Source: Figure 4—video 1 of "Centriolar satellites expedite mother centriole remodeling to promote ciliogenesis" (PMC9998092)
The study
The authors ask what centriolar satellites do in mice and in cultured cells. Satellites are small membrane-less granules found around the centrosome and ciliary base, and PCM1 is one of their core components. Mice and cells lacking PCM1 are compared with controls, and a tagged PCM1 is used for live imaging.

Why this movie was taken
To see satellites in living cells carrying PCM1. The cells are mouse embryonic fibroblasts from Pcm1-SNAP mice, in which a SNAP tag is fused to PCM1 at its own gene; no knockout is shown. Yellow is PCM1-SNAP labelled with tetramethylrhodamine (satellites). Magenta is SiR-tubulin, a live microtubule dye, used here to show cilia; other microtubules can also be labelled. Single panel. Cyan and blue arrowheads are drawn on the frames; the text given does not say what each marks. The printed clock runs from 0 to 1 min 58 s, with about 121 distinct frames, so roughly 1 s apart. Scale bar 3 µm.

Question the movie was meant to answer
How do PCM1-labelled granules behave over time relative to the cilium?

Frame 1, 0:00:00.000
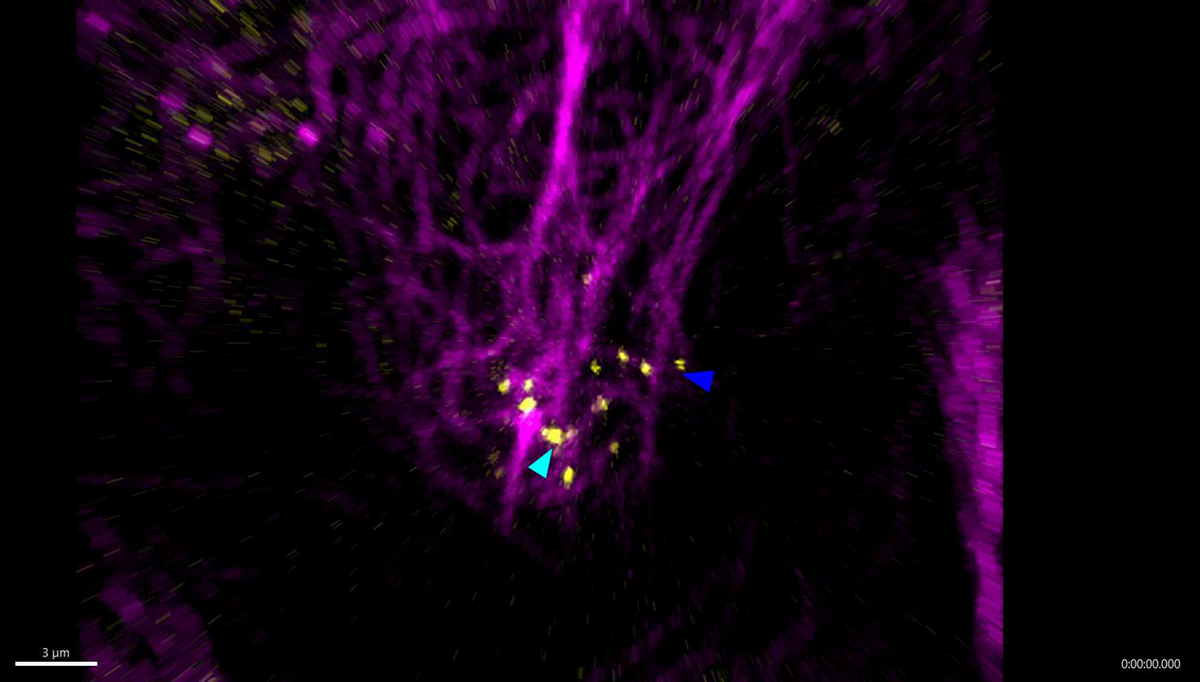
This fibroblast has gathered its centriolar satellites into a loose cluster where its microtubules converge, which fits a pericentrosomal region at the base of a primary cilium. Satellites are membrane-less assemblies scaffolded by PCM1, and they hold many centrosomal and ciliary proteins. In other cells, dynein carries them along microtubules toward the centrosome, kinesin may oppose it, and granules can fuse or split. They are thought to deliver, store or withhold proteins needed by centrioles and cilia. Because the SNAP tag sits on PCM1's own gene, the granules should form at near-native PCM1 levels, without overexpression driving their assembly.

At the start, about a dozen PCM1 granules lie within roughly 7 µm of one another, the larger ones around half a micrometre or more across. Several sit beside a short, intensely tubulin-labelled rod, probably the cilium, although SiR-tubulin also labels the cytoplasmic network and a tight microtubule bundle could look similar. One arrowhead marks a large granule close to this rod, the other a small granule at the cluster's outer edge. A single frame cannot show motion; the next two minutes will test whether granules stay tethered near the cilium, jiggle, travel along microtubules, or merge and separate.

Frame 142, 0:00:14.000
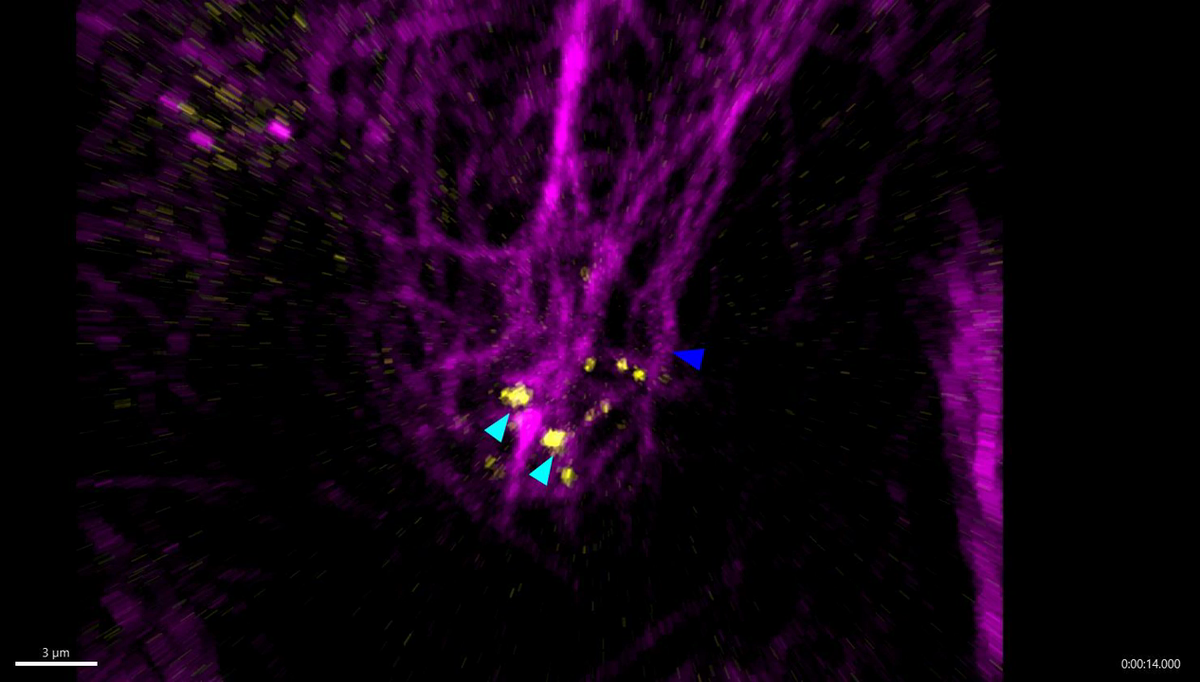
The satellites beside the putative cilium are consolidating. Three separate PCM1 granules at one end of the tubulin-rich rod draw together over about ten seconds and by 14 s form a single larger, still lobed mass. The neighbouring large granule partly overlaps a faint companion and looks more compact. PCM1 self-association probably lets touching granules stick and perhaps fuse, but granules closer than the resolution limit, or stacked in depth, would look the same. Staying together, or becoming round, would favour true fusion.

Mobility differs across the cluster. The small marked granule at its edge shifts roughly half a micrometre inward within about 5 s, then flickers: it nearly vanishes at 7 s, is clear again at 9 and 13 s, and is barely detectable at 14 s. Signal that comes and goes within seconds fits a granule bobbing through the edge of the focal volume better than bleaching or dispersal. Most others only jiggle, and the rod stays put. Such short displacements do not distinguish motor transport from confined diffusion, but they fit satellites loosely retained near the cilium.

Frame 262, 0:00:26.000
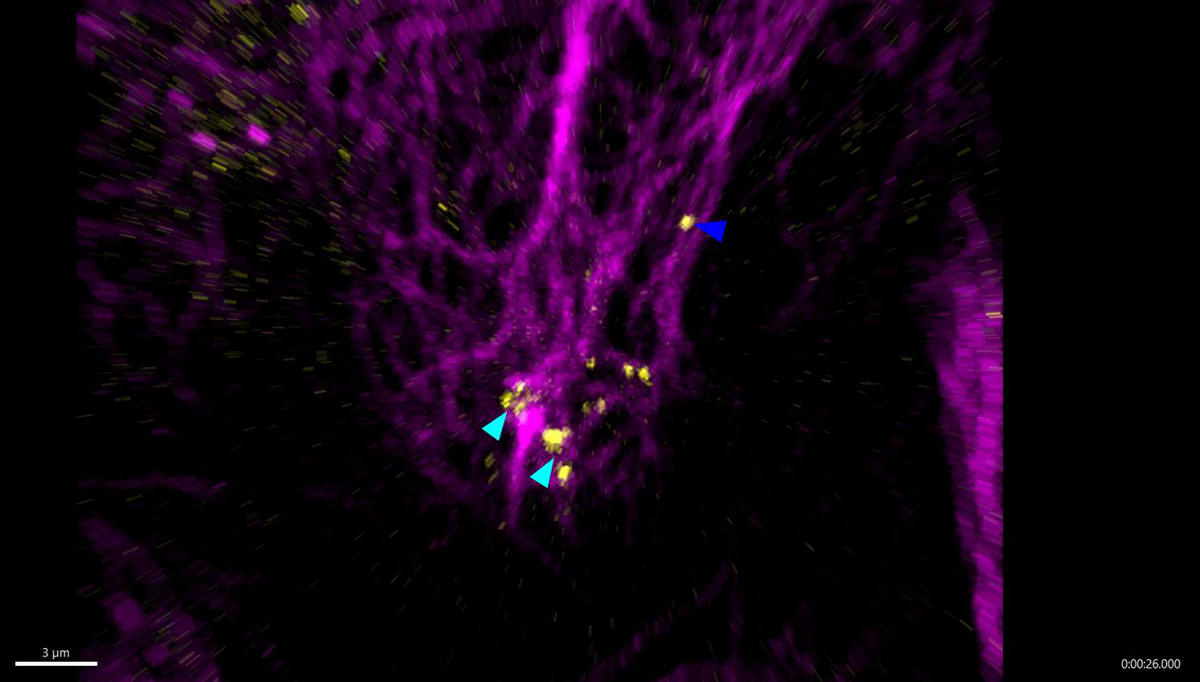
One satellite has left the pericentrosomal cluster, apparently by motor transport. The marked edge granule, faint at 14 s, is bright again at 15 s, already about 1 µm farther along, and creeps outward at about 0.3 µm/s until 20 s. It then runs along a microtubule bundle at about 0.9 µm/s on average, with its fastest second near 1.6 µm/s, and stops at 24 s about 5 µm from where it reappeared. That speed, direction and path argue against diffusion. If plus ends point outward from the convergence zone, as is usual in fibroblasts, a kinesin is the likely motor, but neither polarity nor motor is shown. The slow-fast-pause pattern could reflect changing motor engagement. Its return to view, if it is the same granule, makes bleaching or dispersal a poor explanation for the earlier flicker.

The satellites beside the putative cilium stay put. The lobed mass does not last: it shows two bodies at 15-16 s and about five distinct PCM1 granules by 18 s, so its consolidation was probably reversible clustering, not fusion. Its neighbour remains compact.

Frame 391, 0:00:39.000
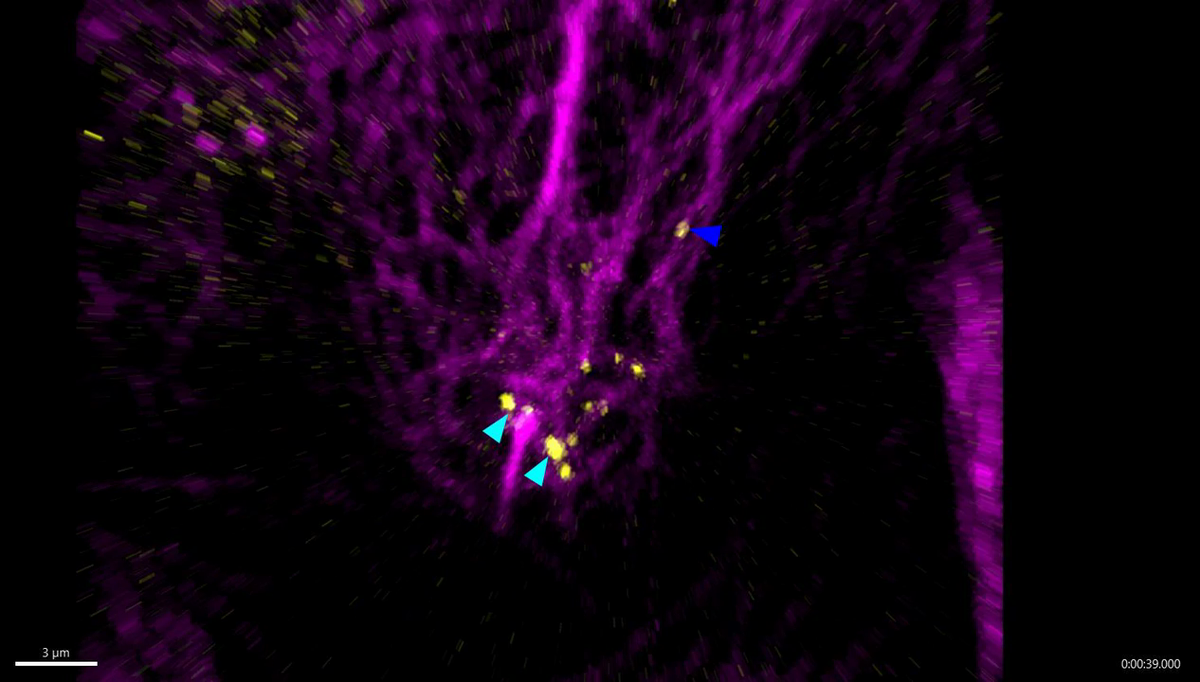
The outbound satellite has stopped travelling but stays associated with its microtubule bundle. From 26 to 32 s the marked granule slips back roughly 0.6 µm toward the convergence zone, then wavers within a few tenths of a micrometre until 39 s. A freely diffusing granule would probably have wandered off the track, so it is more likely tethered, with its motors idle or opposing one another; a passive anchor or crowding would look similar. A second, fainter PCM1 granule among the microtubules between it and the cluster, present since the start, keeps the same place to within about half a micrometre, so not every granule in this network is being moved.

Near the putative cilium, granules keep rearranging without dispersing. The loosened group stays multi-granular through 36 s, then by 39 s is mostly one compact granule. Its fainter companion overlaps the rod's broad, bright end from 38 s, either touching it or lying above or below. The large neighbour now has a small granule at its side, possibly split off or newly in focus. At the cluster's edge, a close pair separates by 28 s. This supports reversible clustering over permanent fusion.

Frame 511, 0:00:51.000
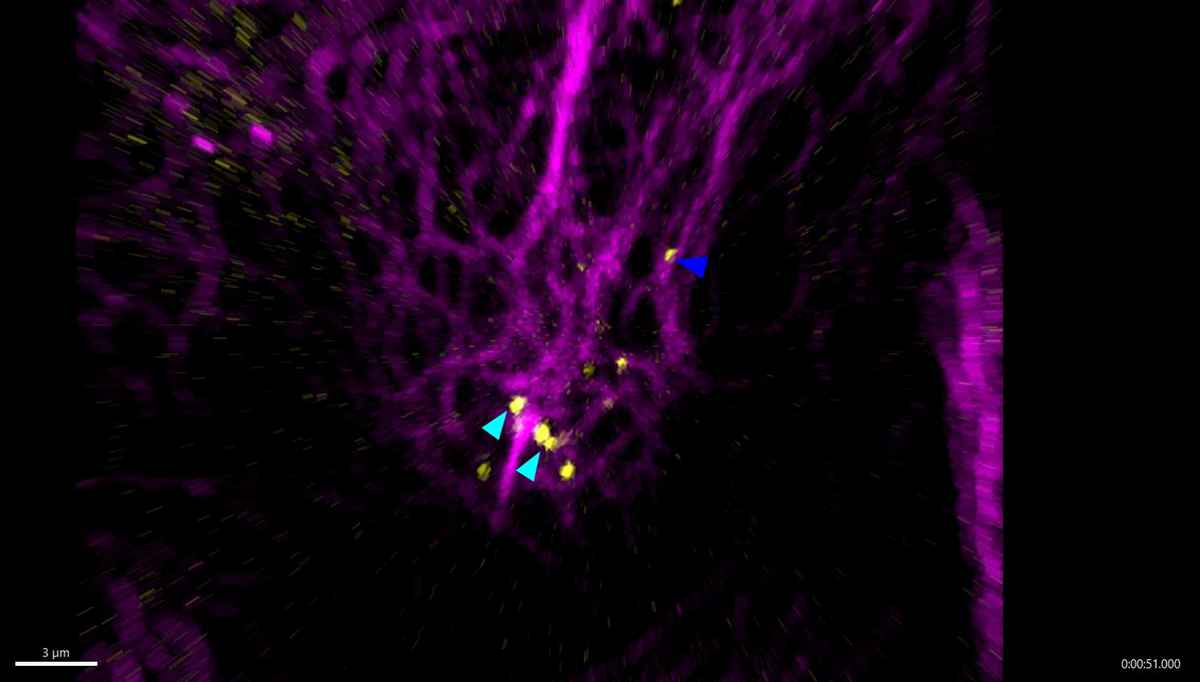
The outbound satellite has reversed, travelling about 1 µm back toward the pericentrosomal zone while staying on its microtubule bundle. It barely moves until 43 s, covers roughly 0.6 µm in the next second, then creeps inward to 51 s. This step after a long stall suggests a tethered granule re-engaging a motor. Dynein is the natural candidate if minus ends lie at the convergence zone, although sliding or bending of the bundle could contribute.

The satellites beside the putative cilium draw closer to its cluster-facing end. The gap between the two large marked granules shrinks from about 2.4 to 1.4 µm while the rod stays still, so cell drift is not the cause. One briefly splits into lobes around 41-43 s, then compacts again; the other becomes lobed against a fainter partner. The PCM1 granule overlapping the rod's end is gone by 42 s, so that contact was brief.

Across the rod, where a faint granule had been visible until about 28 s, PCM1 signal returns at 41 s, brighter, and persists, probably by re-entering focus. The outermost of three edge granules vanishes between 43 and 44 s. Its neighbour does not brighten, so merging is unlikely; leaving focus fits better, though a fast unseen departure is possible.

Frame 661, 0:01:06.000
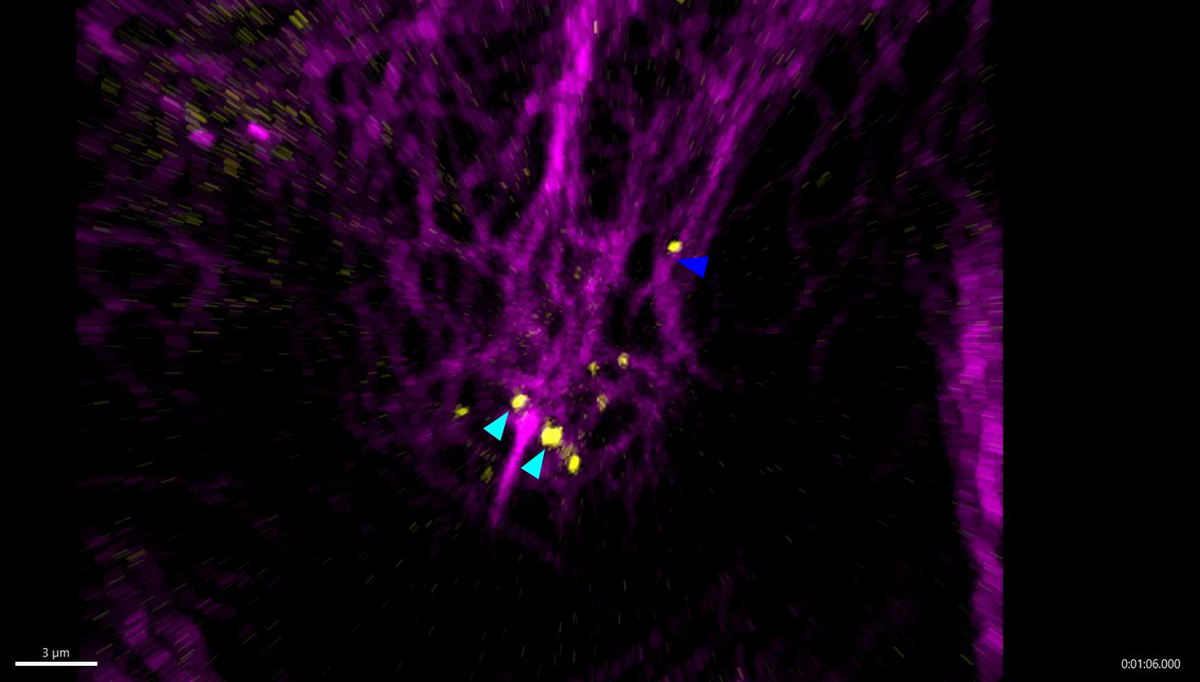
The satellites have entered a quiet phase, holding position at both sites. The outbound satellite has not continued its return: its PCM1 granule stays on the microtubule bundle and, by 66 s, sits only about 0.3-0.4 µm farther out than at 51 s. The earlier inward step was therefore a brief excursion. A pause on the track, with motors balanced, idle or replaced by a passive tether, explains this better than sustained dynein transport.

Beside the putative cilium, one large satellite changes shape more than place. It is elongated, up to almost twice as long as wide, until 59 s, then becomes nearly round within a second and stays so to 66 s. Close packing, stacking in depth or fusion could explain this; the granule's centre is too bright to show internal gaps, and the group has loosened before. The distance to the other marked satellite widens slightly, from about 1.4 to 1.8 µm, so their approach was not a lasting convergence.

Another PCM1 granule emerges faintly at the cluster's flank by 53 s, is clear by 56 s and then stays put, while the one across the rod dims without being lost. With no path seen, focus changes are likely for both.

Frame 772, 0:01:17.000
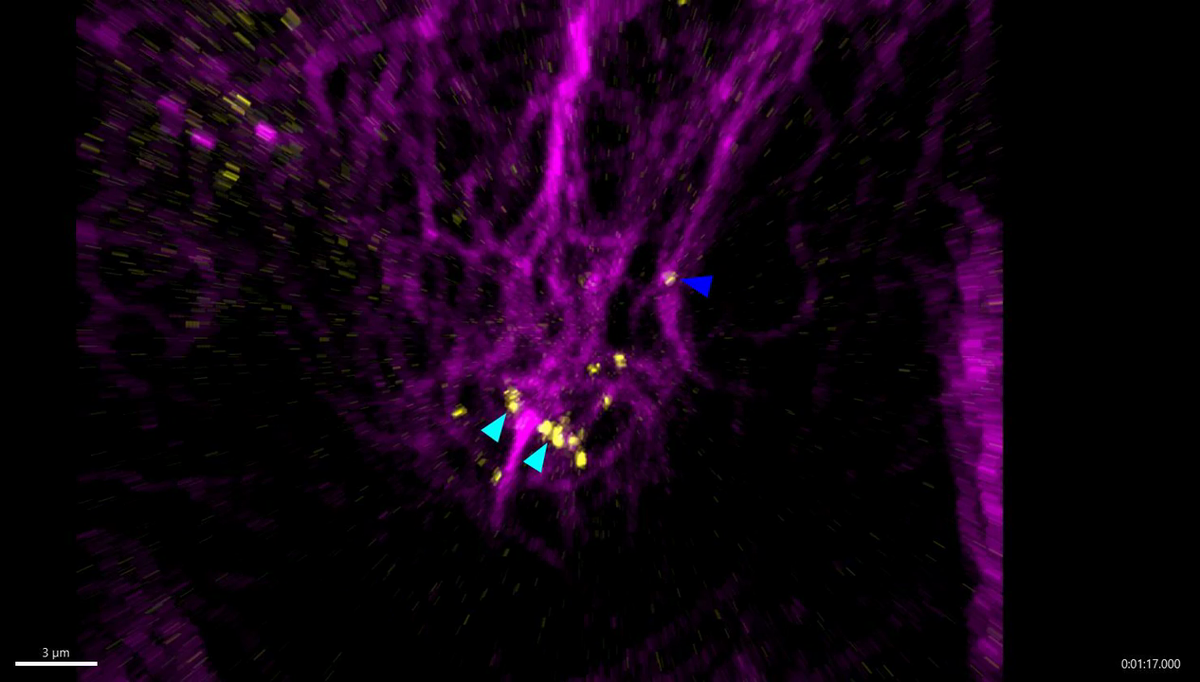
The outbound satellite has resumed its return, and this time it goes further. It stays almost still on its microtubule bundle until 76 s, drifting inward by no more than about 0.3 µm, then covers about 0.8 µm in a single second, dimming slightly as it goes. A long stall broken by a fast step along the track again suggests motor re-engagement, probably of dynein if minus ends lie at the convergence zone. It also makes irreversible anchoring during the pause unlikely.

Both marked satellites beside the putative cilium loosen. The one at the cluster-facing end separates into two granules by about 70-75 s and is a multi-lobed group at 77 s. The larger one stays round until 75 s, then appears as a short chain of PCM1 granules at 76-77 s. Its roughly 16 s of compactness was therefore probably tight packing rather than complete fusion, although true fission or a focus change could look similar.

The granule across the rod moves toward it, from about 0.8 µm off its axis at 72 s to 0.4 µm by 76 s, and so lies directly against the rod's thin part. Cohesion among satellites is falling, but none leaves the rod's surroundings.

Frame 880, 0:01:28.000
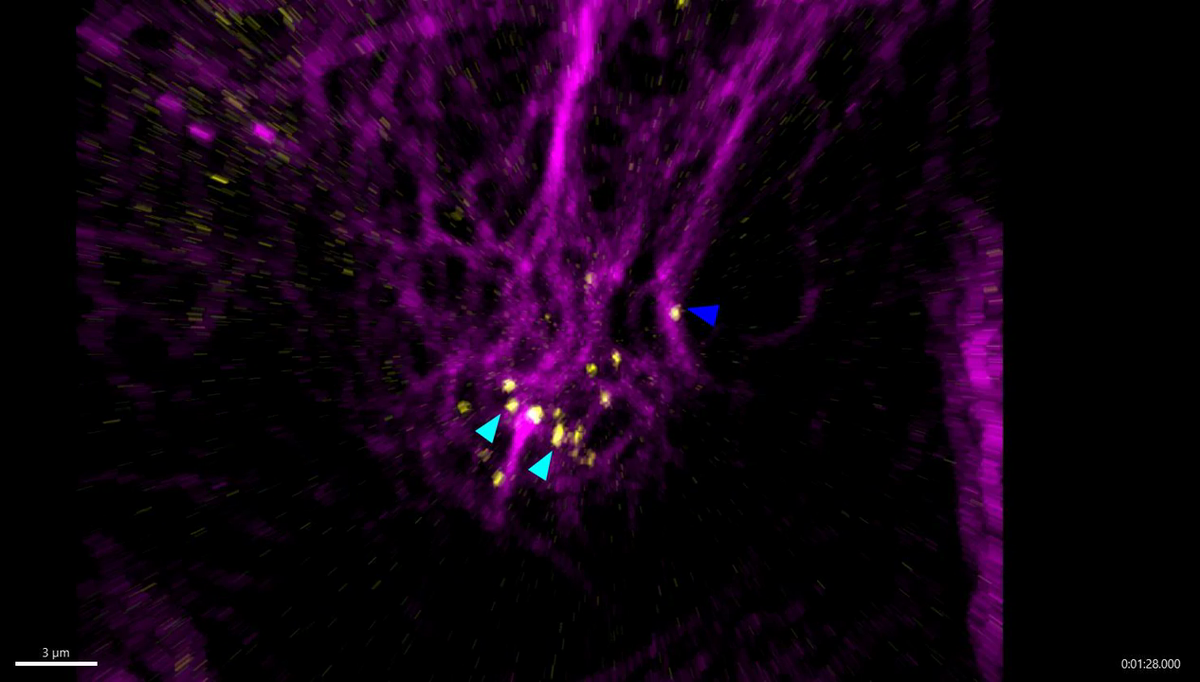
The outbound satellite is returning in bursts. Its PCM1 granule covers about 1 µm between 77 and 79 s, holds almost still on its microtubule bundle until 87 s, then steps inward about 0.5 µm by 88 s. With the run before it, this makes roughly 2 µm of inward travel since 75 s. The fast steps between pauses fit intermittent motor engagement, probably dynein, and suggest a genuine return, unlike the earlier brief excursion, though it is still short of the cluster.

Beside the putative cilium, a satellite separates from the chain at its cluster-facing end. The granule nearest the rod moves about 0.9 µm between 78 and 84 s, overlaps the rod's broad, bright end from 82 s, and stays there to 88 s while its former neighbours remain behind. This could be docking at the ciliary base, or a granule passing above or below it; a different granule made a shorter overlap there around 38-41 s. The other marked satellite resolves into two granules, now about 0.75 µm apart, and the granule against the rod's thin part holds its place. The chain and the pair thus look like separable granules clustered together, not fused bodies.

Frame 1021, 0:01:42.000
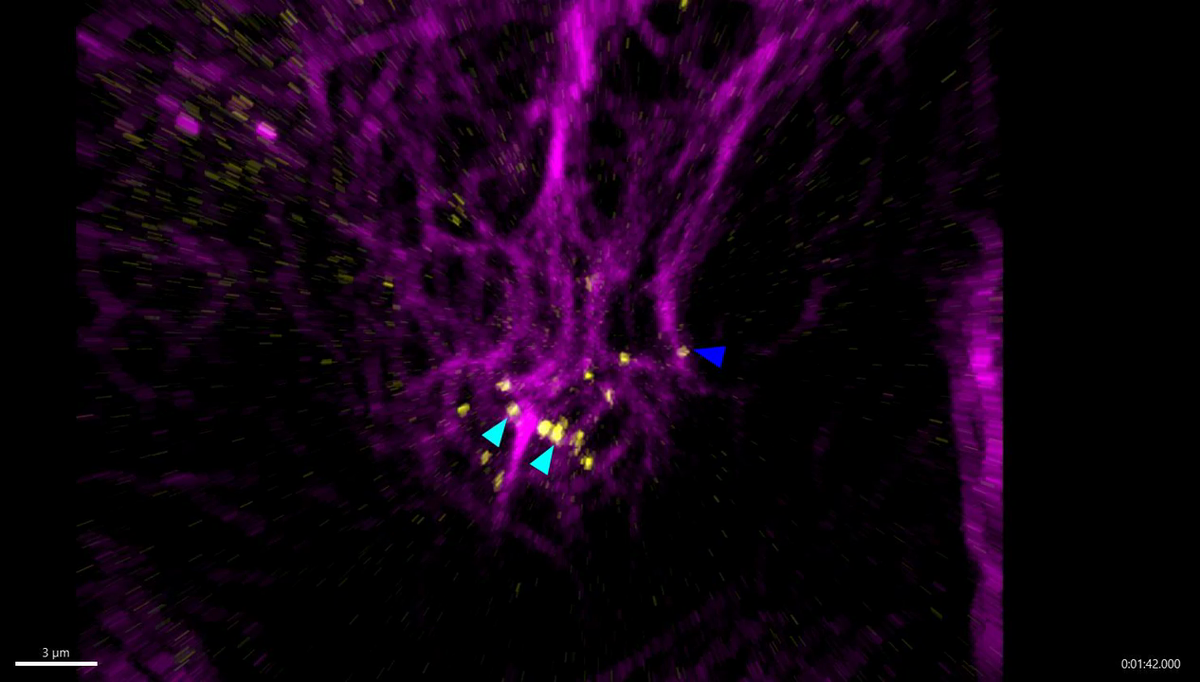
The outbound satellite has nearly re-entered the pericentrosomal area, still in bursts. Its PCM1 granule covers about 1 µm along the microtubule bundle by 90 s, pauses to 92 s, then moves nearly 1 µm further by 97 s, dimming as it goes. By 102 s it is clearer again, having slipped outward about 0.5 µm. The fast steps still suggest intermittent transport, probably by dynein, while the late reversal fits opposing motors, slippage or bundle movement. The dimming is probably a focus change.

Beside the putative cilium, the satellite overlapping the rod's bright end does not stay. It moves off by 90 s, rejoins its former neighbours and is almost indistinguishable from them at 97 s, though distinct lobes are visible again by 102 s. This weakens the idea of lasting capture at the ciliary base; a transient contact or a pass above or below fits better. As it leaves, one of the two granules at the other marked site shifts about 0.4 µm inward and by 96 s lies against the opposite corner of the same end, staying near it to 102 s, while its partner stays behind. A granule also remains against the rod's thin part. Individual satellites thus exchange places around the rod without wholesale dispersal.

